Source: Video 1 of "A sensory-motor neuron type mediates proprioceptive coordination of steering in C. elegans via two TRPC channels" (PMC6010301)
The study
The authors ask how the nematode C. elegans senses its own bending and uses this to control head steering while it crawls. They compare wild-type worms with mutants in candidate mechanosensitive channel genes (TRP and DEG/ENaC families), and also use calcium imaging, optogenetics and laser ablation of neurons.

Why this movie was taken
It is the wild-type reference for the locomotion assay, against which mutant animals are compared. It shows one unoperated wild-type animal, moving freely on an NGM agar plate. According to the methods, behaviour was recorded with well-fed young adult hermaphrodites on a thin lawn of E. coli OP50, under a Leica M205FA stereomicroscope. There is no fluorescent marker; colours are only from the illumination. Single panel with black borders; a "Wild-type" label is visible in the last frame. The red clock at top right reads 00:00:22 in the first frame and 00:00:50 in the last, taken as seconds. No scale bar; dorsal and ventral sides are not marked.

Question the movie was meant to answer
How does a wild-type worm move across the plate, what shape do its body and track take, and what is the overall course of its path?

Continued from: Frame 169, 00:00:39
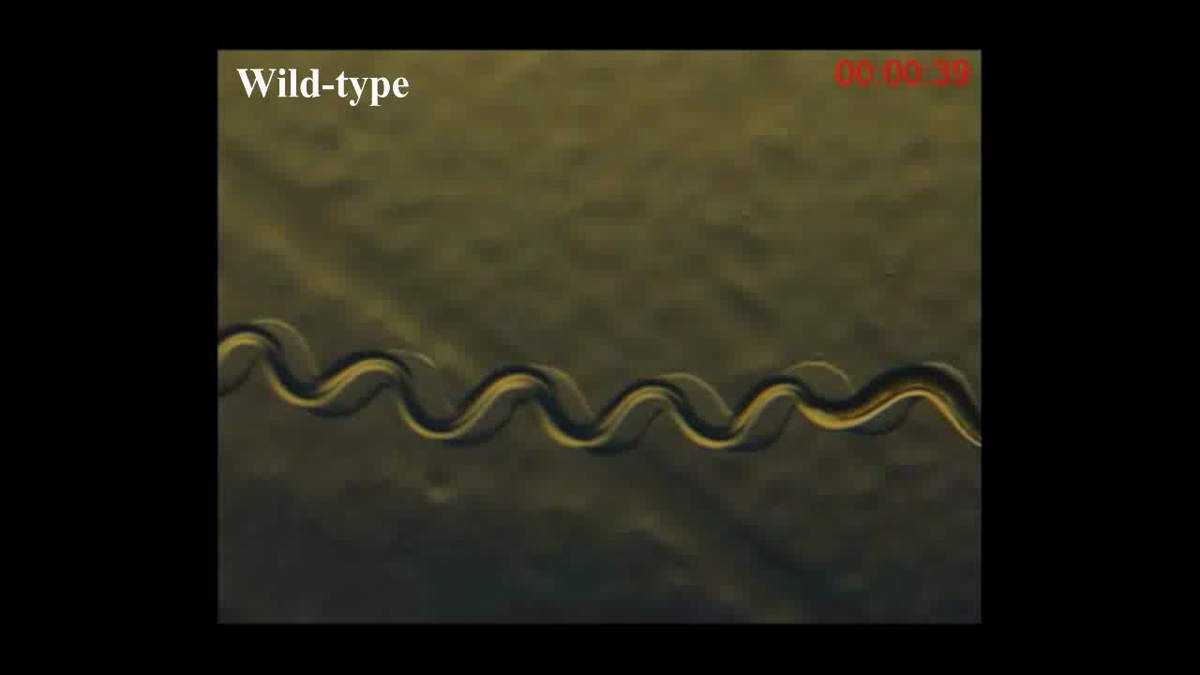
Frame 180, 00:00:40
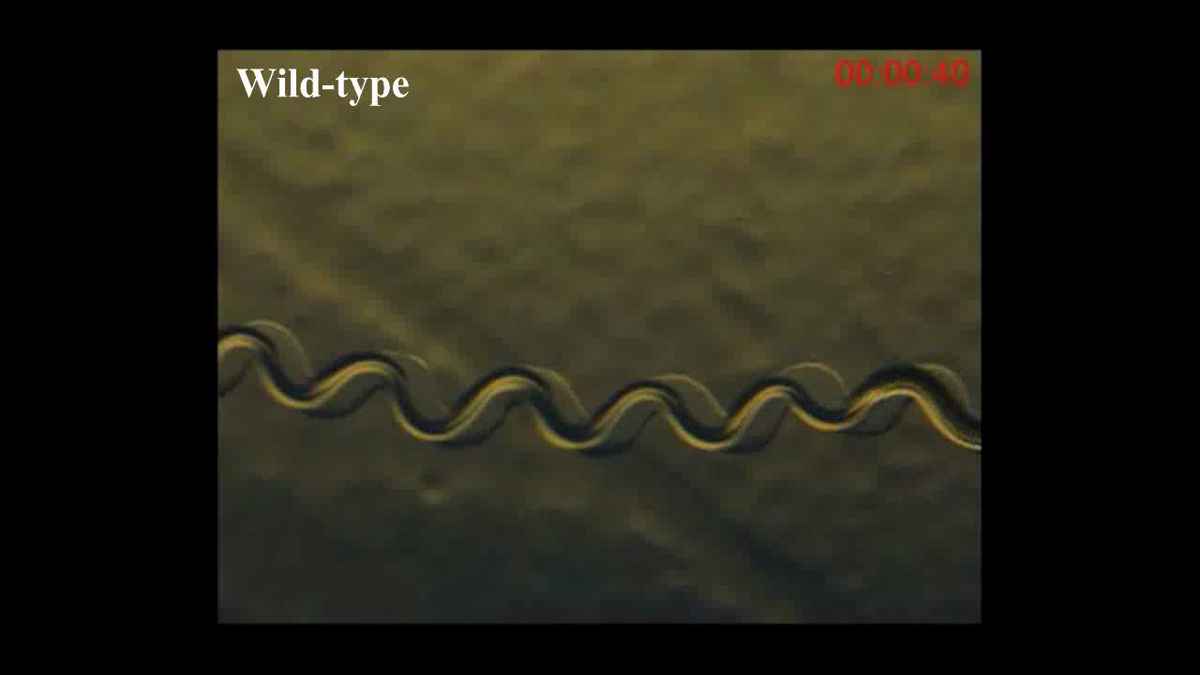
The worm keeps crawling forward, and the posterior body passes through the shallow trough the head made about one cycle ago. Relative to the agar, the tail slides from the descending flank through that trough and onto the next rise. This is about half a wave, or roughly a third of a body length, in about a second. The advance is steady, with empty groove left behind and no pause or reversal.

The head stays out of view, but the body ahead of the latest arch is now levelling at the edge of view. The head has therefore probably already reversed, and the bend is being passed tailward by alternating motor neuron activity. The arch itself drifts back by about a tenth of a wave, widening the thin arc of old groove ahead of it, so some slip continues.

This emerging trough already lies at about the depth of those before the shallow one, which weakens my suggestion that the course was tilting: one shallow head bend may explain it.

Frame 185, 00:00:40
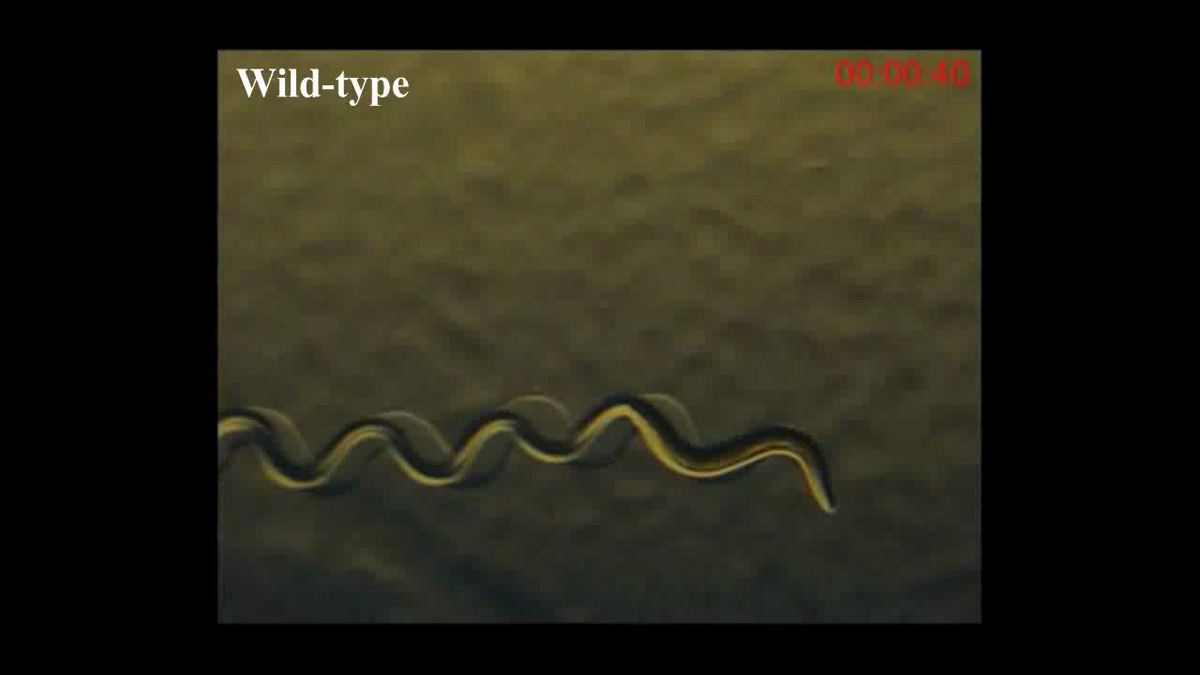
The worm is driving a new, strong head bend, so the head rhythm ran on while the head was out of view. With the plate moved back, the body ahead of the last trough rises into a low arch, confirming the reversal I had inferred. The head has already reversed again over that arch and is plunging down past the level of the trough, where its descent slows. Neck muscles on that side are probably contracting hard, and no opposing hook is clear at the tip yet.

Relative to its groove, the tail climbs the flank to the next crest, about a fifth of a body length, without backing.

The rise into the new arch is long and shallow, and its crest lies about half a bend height below the previous one. This argues against my suggested tilt away from the earlier veer: the heading is turning gently back toward that veer's side. An incomplete swing followed by a strong one would steer this way, but the cause, sensory or intrinsic, cannot be told.

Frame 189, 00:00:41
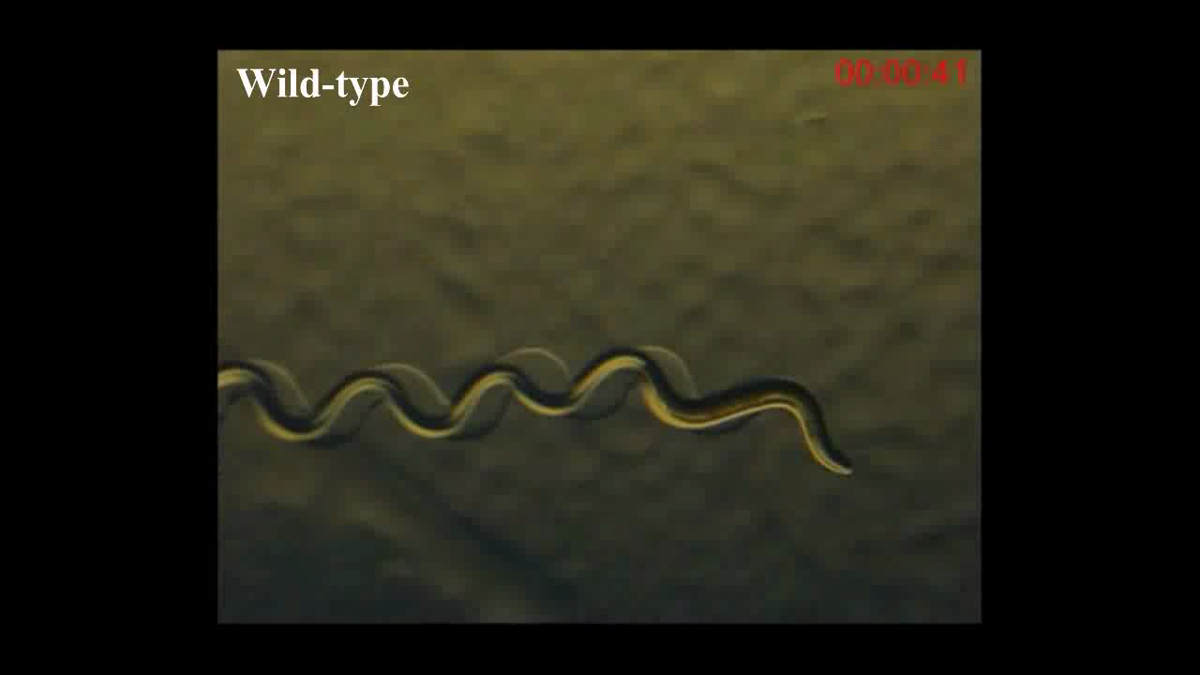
The worm is ending its strong head swing, and the opposing head muscles are probably taking over at the tip. The head first continues down and forward with a straight front, then the very tip levels into a shallow hook while the neck behind it still slopes steeply from the new arch. This is the same tip-first turnaround seen near clocks 30 and 35, and it fits either stretch feedback from the bent neck or an intrinsic head rhythm.

Once the plate shift is allowed for, the head gains a little under a tenth of a body length in well under a second. The tail slides over its crest and starts down the next flank, and the trough and arch between them stay almost fixed on the agar, so there is little slip over this interval.

The head begins turning back from a point more than half a bend height beyond the last trough. That deep swing strengthens the case for a gentle turn toward the earlier veer's side, but the depth of the counter-swing will decide whether it lasts.

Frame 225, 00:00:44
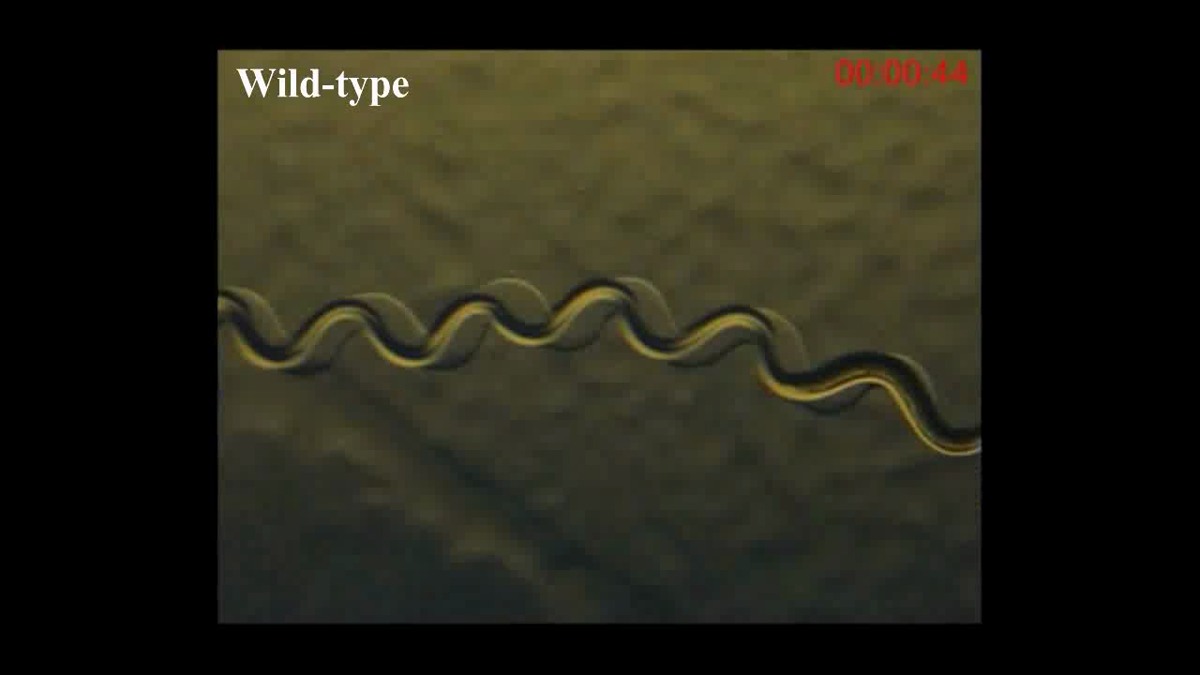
The worm turns gently while its head rhythm runs on unbroken. The hook at the tip deepens, and the head rises along a moderate slope for about a second. It then arches over and plunges steeply down the other side within clock 43, before leaving view. Head muscles on alternate sides have probably taken over twice. At the edge of view the body behind the plunge is levelling into a trough, so a third switch has probably begun.

This counter-swing is shallow and again lies between two deep swings, so each new crest and trough sits farther toward the earlier veer's side. The track axis now tilts by roughly 15–20°, confirming the turn I had left open. A small left–right bias in head bending would redirect the worm this way, though its sensory or intrinsic origin cannot be told.

Relative to the agar, the tail gains slightly more than one wave, about three-quarters of a body length, without pause or reversal. Crests drift back within their grooves as before, so modest slip persists.

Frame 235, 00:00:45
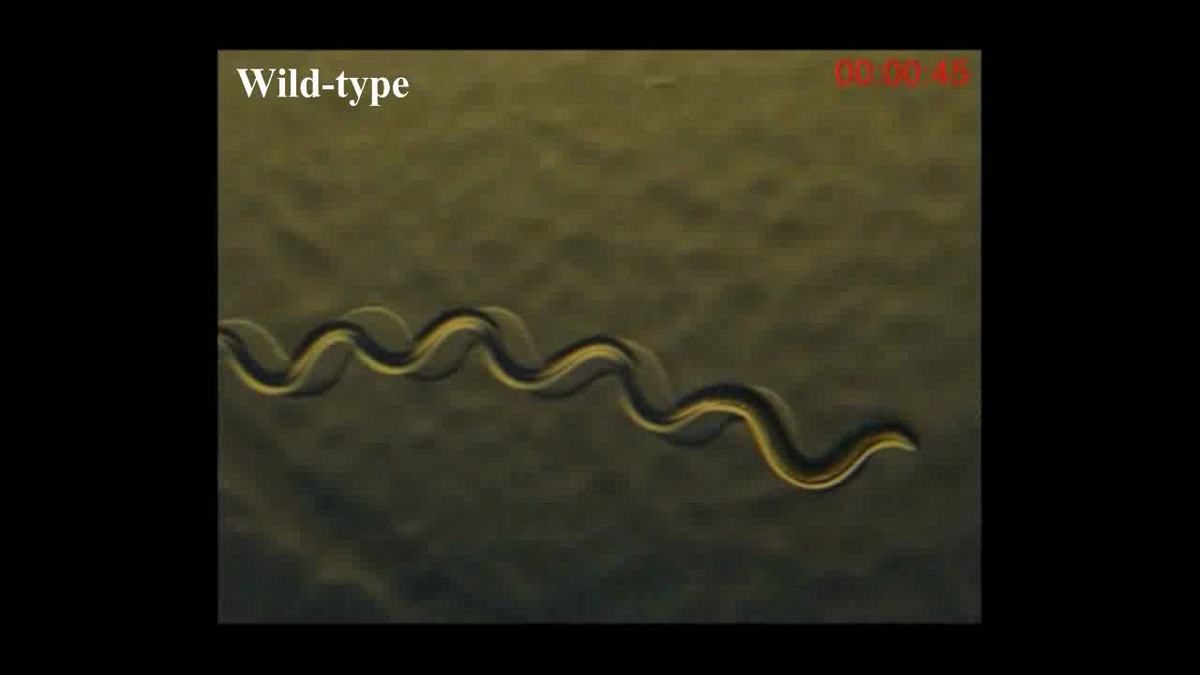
The worm keeps crawling forward and is already ending its next head swing. Moving the plate back brings the head into view and confirms the third switch I had inferred: the neck curves through a deep new trough and the head rises up the far side. The tip then levels and noses over while the neck behind it still slopes upward. Head muscles on the opposite side are probably taking over, again tip first, which fits either stretch feedback or an intrinsic rhythm.

The head rises only about half as far as it plunged before turning back. A shallow swing again follows a deep one, so the gentle turn toward the earlier veer's side continues, with the axis still tilted by roughly 15–20°. A persistent left–right bias in head bending could produce this without altering the rhythm.

Relative to its groove, the tail slides through its trough and onto the next rise, about a quarter of a body length, without backing. The mid-body arch leaves old groove ahead of it, so modest slip persists.

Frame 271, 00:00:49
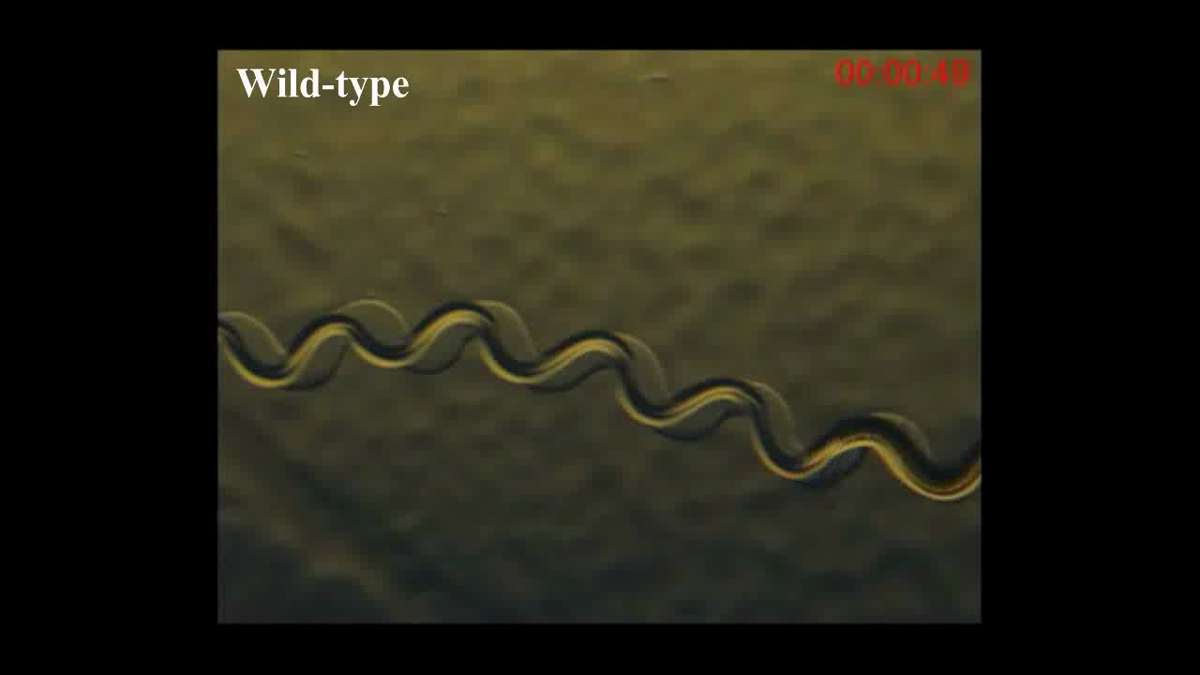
The worm keeps crawling forward and completes another strong head swing. The nosing-over already under way becomes a tight arch, and the head plunges steeply through clock 46. By clock 47 the tip hooks upward while the neck behind it still slopes down, and the head then climbs out of view by about clock 48. Opposing head muscles have probably taken over again, and the following body inherits a new arch and trough. The next switch cannot be seen.

Relative to the groove, the tail advances nearly one wave, about two-thirds of a body length, without visible pause or reversal. The previous trough drifts back by roughly an eighth of a wave, so modest slip persists.

The newest trough drops less than half as far below its predecessor as the one before it did. The turn is therefore probably easing, with the new heading partly kept. More balanced head bends would do this, but sensory correction cannot be told from ordinary variation.

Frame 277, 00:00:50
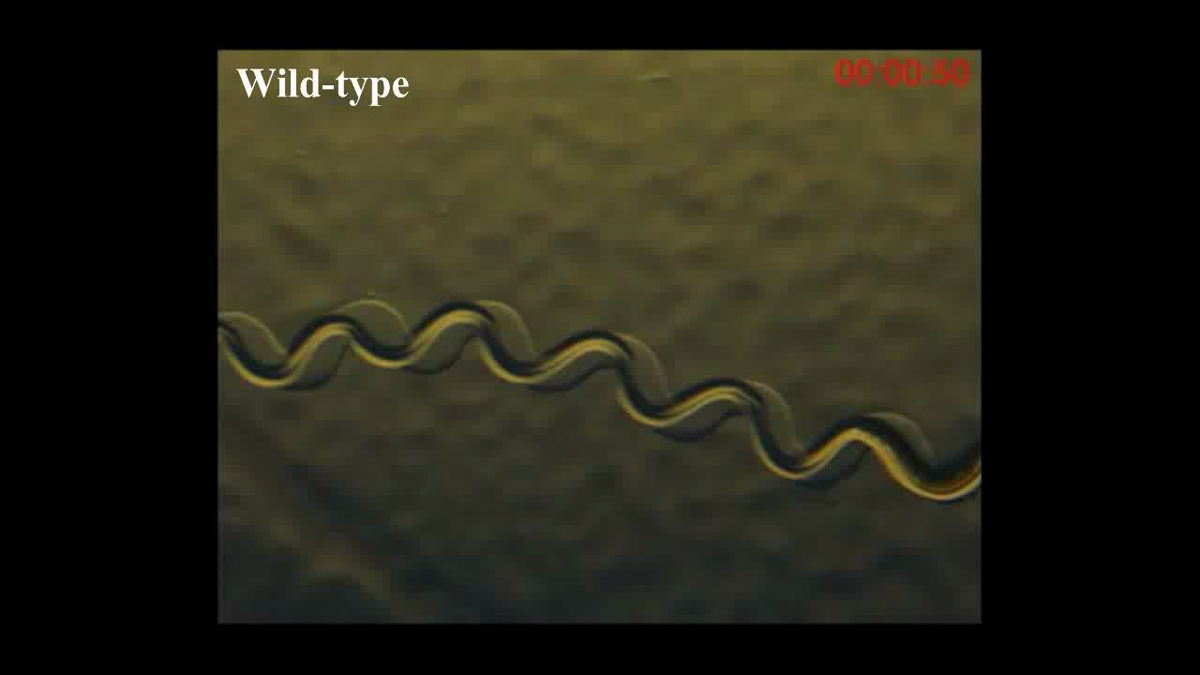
The worm is still crawling forward as the movie ends, its posterior body passing through the last arch the head made. The tail slides from the trough up most of the next flank, a gain of between a tenth and a fifth of a body length in well under a second, with no pause or backing. Tailward passage of motor activity probably keeps this arch bent. Its crest drifts back by about a tenth of a wave, exposing more old groove ahead of it, while the trough at the edge of view barely moves, so modest slip persists. The head stays out of view, so its current swing, and whether the turn is really ending, cannot be judged.

The groove left behind records the run: evenly spaced, alternating bends on a nearly straight course, then a gentle turn made by unequal head swings, with no reversal or sharp turn seen in about 28 seconds. This is the wild-type reference; it does not by itself show which sensory channels maintain it.

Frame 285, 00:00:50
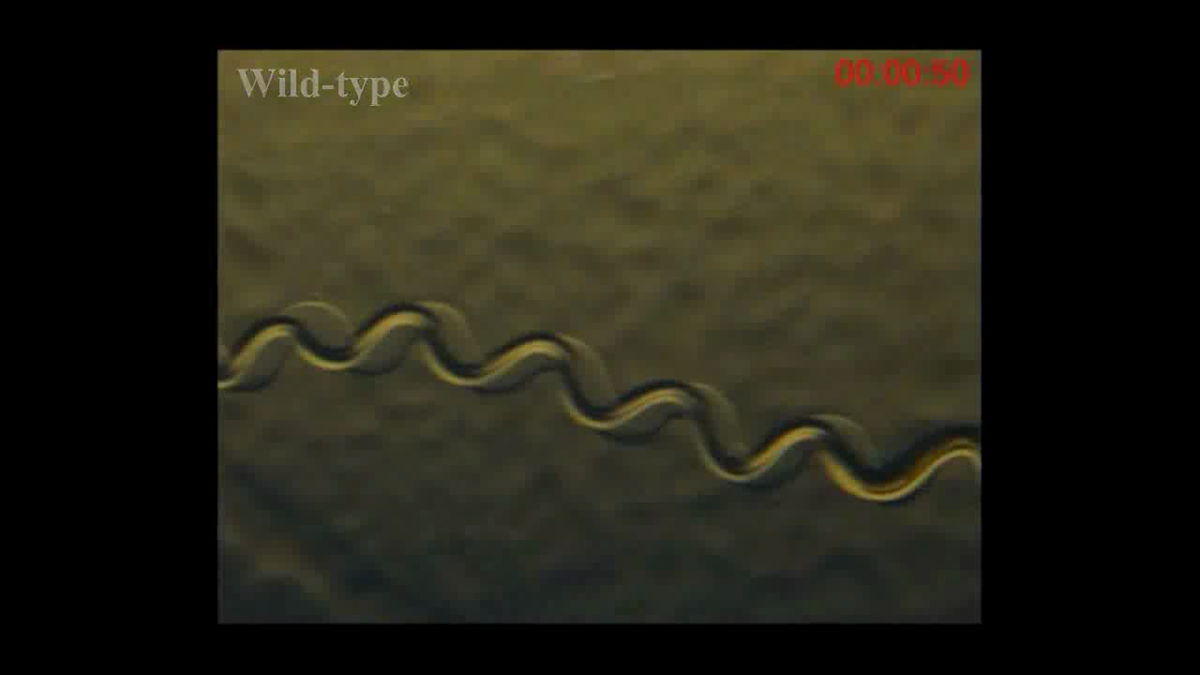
The worm keeps crawling forward, and its rhythm has produced another counter-bend, confirmed because the plate shift brings more of the front of the body into view. Ahead of the last trough, the body rises, levels into a new arch and just begins to descend at the edge of view. The head, still unseen, must therefore have reversed again, probably as the opposing neck muscles took over.

Relative to its groove, the tail slides over the next crest and onto the descending flank, between a tenth and a fifth of a body length in under a second. The trough ahead stays almost fixed on the agar, so thrust is efficient.

The new crest lies only about a quarter as far below its predecessor as the one before did, in keeping with the small step between the last two troughs. This answers the question I left open: the turn is easing. These last steps tilt the track by only about 5°, against 15–20° at the height of the turn, so most of the tilt has been undone, although the newest arch may still settle. More balanced head bends would explain it, but not whether proprioception balanced them.

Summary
The worm crawls by passing alternating dorsoventral bends from head to tail; its body presses a groove into the agar and pushes against it. In other work, motor neurons drive opposing muscles, and proprioception helps shape each bend. Here the head swings from side to side about every 2.9 seconds, and the body inherits each swing. The animal spans roughly 1.3 to 1.5 waves and gains about two-thirds of a body length per wave, or nearly a quarter of a body length each second.

From clock 22 to 26 the course is nearly straight. A small veer at 26–29 fades by 34. From about 40 to 46, shallow and deep head swings alternate and the track tilts by roughly 15–20° toward one side. By 47–50 the new bends step sideways by only about 5°, so most of that tilt has been undone and the track is mainly left displaced to that side. I saw no reversal, pause or sharp turn, although the head was out of view at times, for example around 33–34, 38–40 and 48–50. Modest slip persists.

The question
The movie answers the question clearly for this one animal. The worm moves forward by smooth, alternating bends of similar spacing, and its body largely follows the path the head lays down (clock 31). Its track is a regular sinusoid, nearly straight overall (39), then bending gently to one side (44) before straightening again (50).

It answers only partly as a reference for mutants. One animal over about 28 seconds cannot give the wild-type range of bend depth, speed or path curvature. There is no scale bar, and dorsal and ventral cannot be told apart, so speed in micrometres and the side of the turn remain unknown. No mutant is shown here, so the sensory mechanism is not tested. The study's companion movie of a *trp-1 trp-2* double mutant shows what the contrast looks like: that animal still makes regular bends but loops back to its own track within about 15 seconds, whereas this worm never turns by more than a gentle angle.

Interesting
1. Unequal head swings steer without breaking the rhythm. Deep swings toward one side alternate with shallow ones during the turn (40–46). This could mean that a left–right bias is added to a running oscillator. I am moderately sure, from one turn. Test: trace midlines in many worms, relate swing asymmetry to heading change, and image dorsal and ventral SMD neurons during turns.

2. Head reversals start at the tip. The tip hooks back while the neck keeps its bend (30, 35, 41, 47). I am fairly sure of the order, which any head-to-tail wave would give, but not of its cause: stretch feedback or an intrinsic head rhythm. In other work, brief inhibition of head muscles shifts the rhythm in a way that fits a switch set by a proprioceptive threshold (PMC8560089). Test: hold or optogenetically relax the neck in wild-type and channel mutants and ask whether tip reversal shifts in time.

3. Slip recurs: between its making at the head and the passing of the tail, each bend drifts back by about a fifth of a wave (roughly an eighth to three tenths), seen as thin arcs of old groove ahead of crests. Worms on plates are often described as crawling almost without slip (PMC2430527). It could reflect yielding agar or the worm's bending force. I am sure it occurs, but not why. Test: vary agar stiffness and lawn thickness.

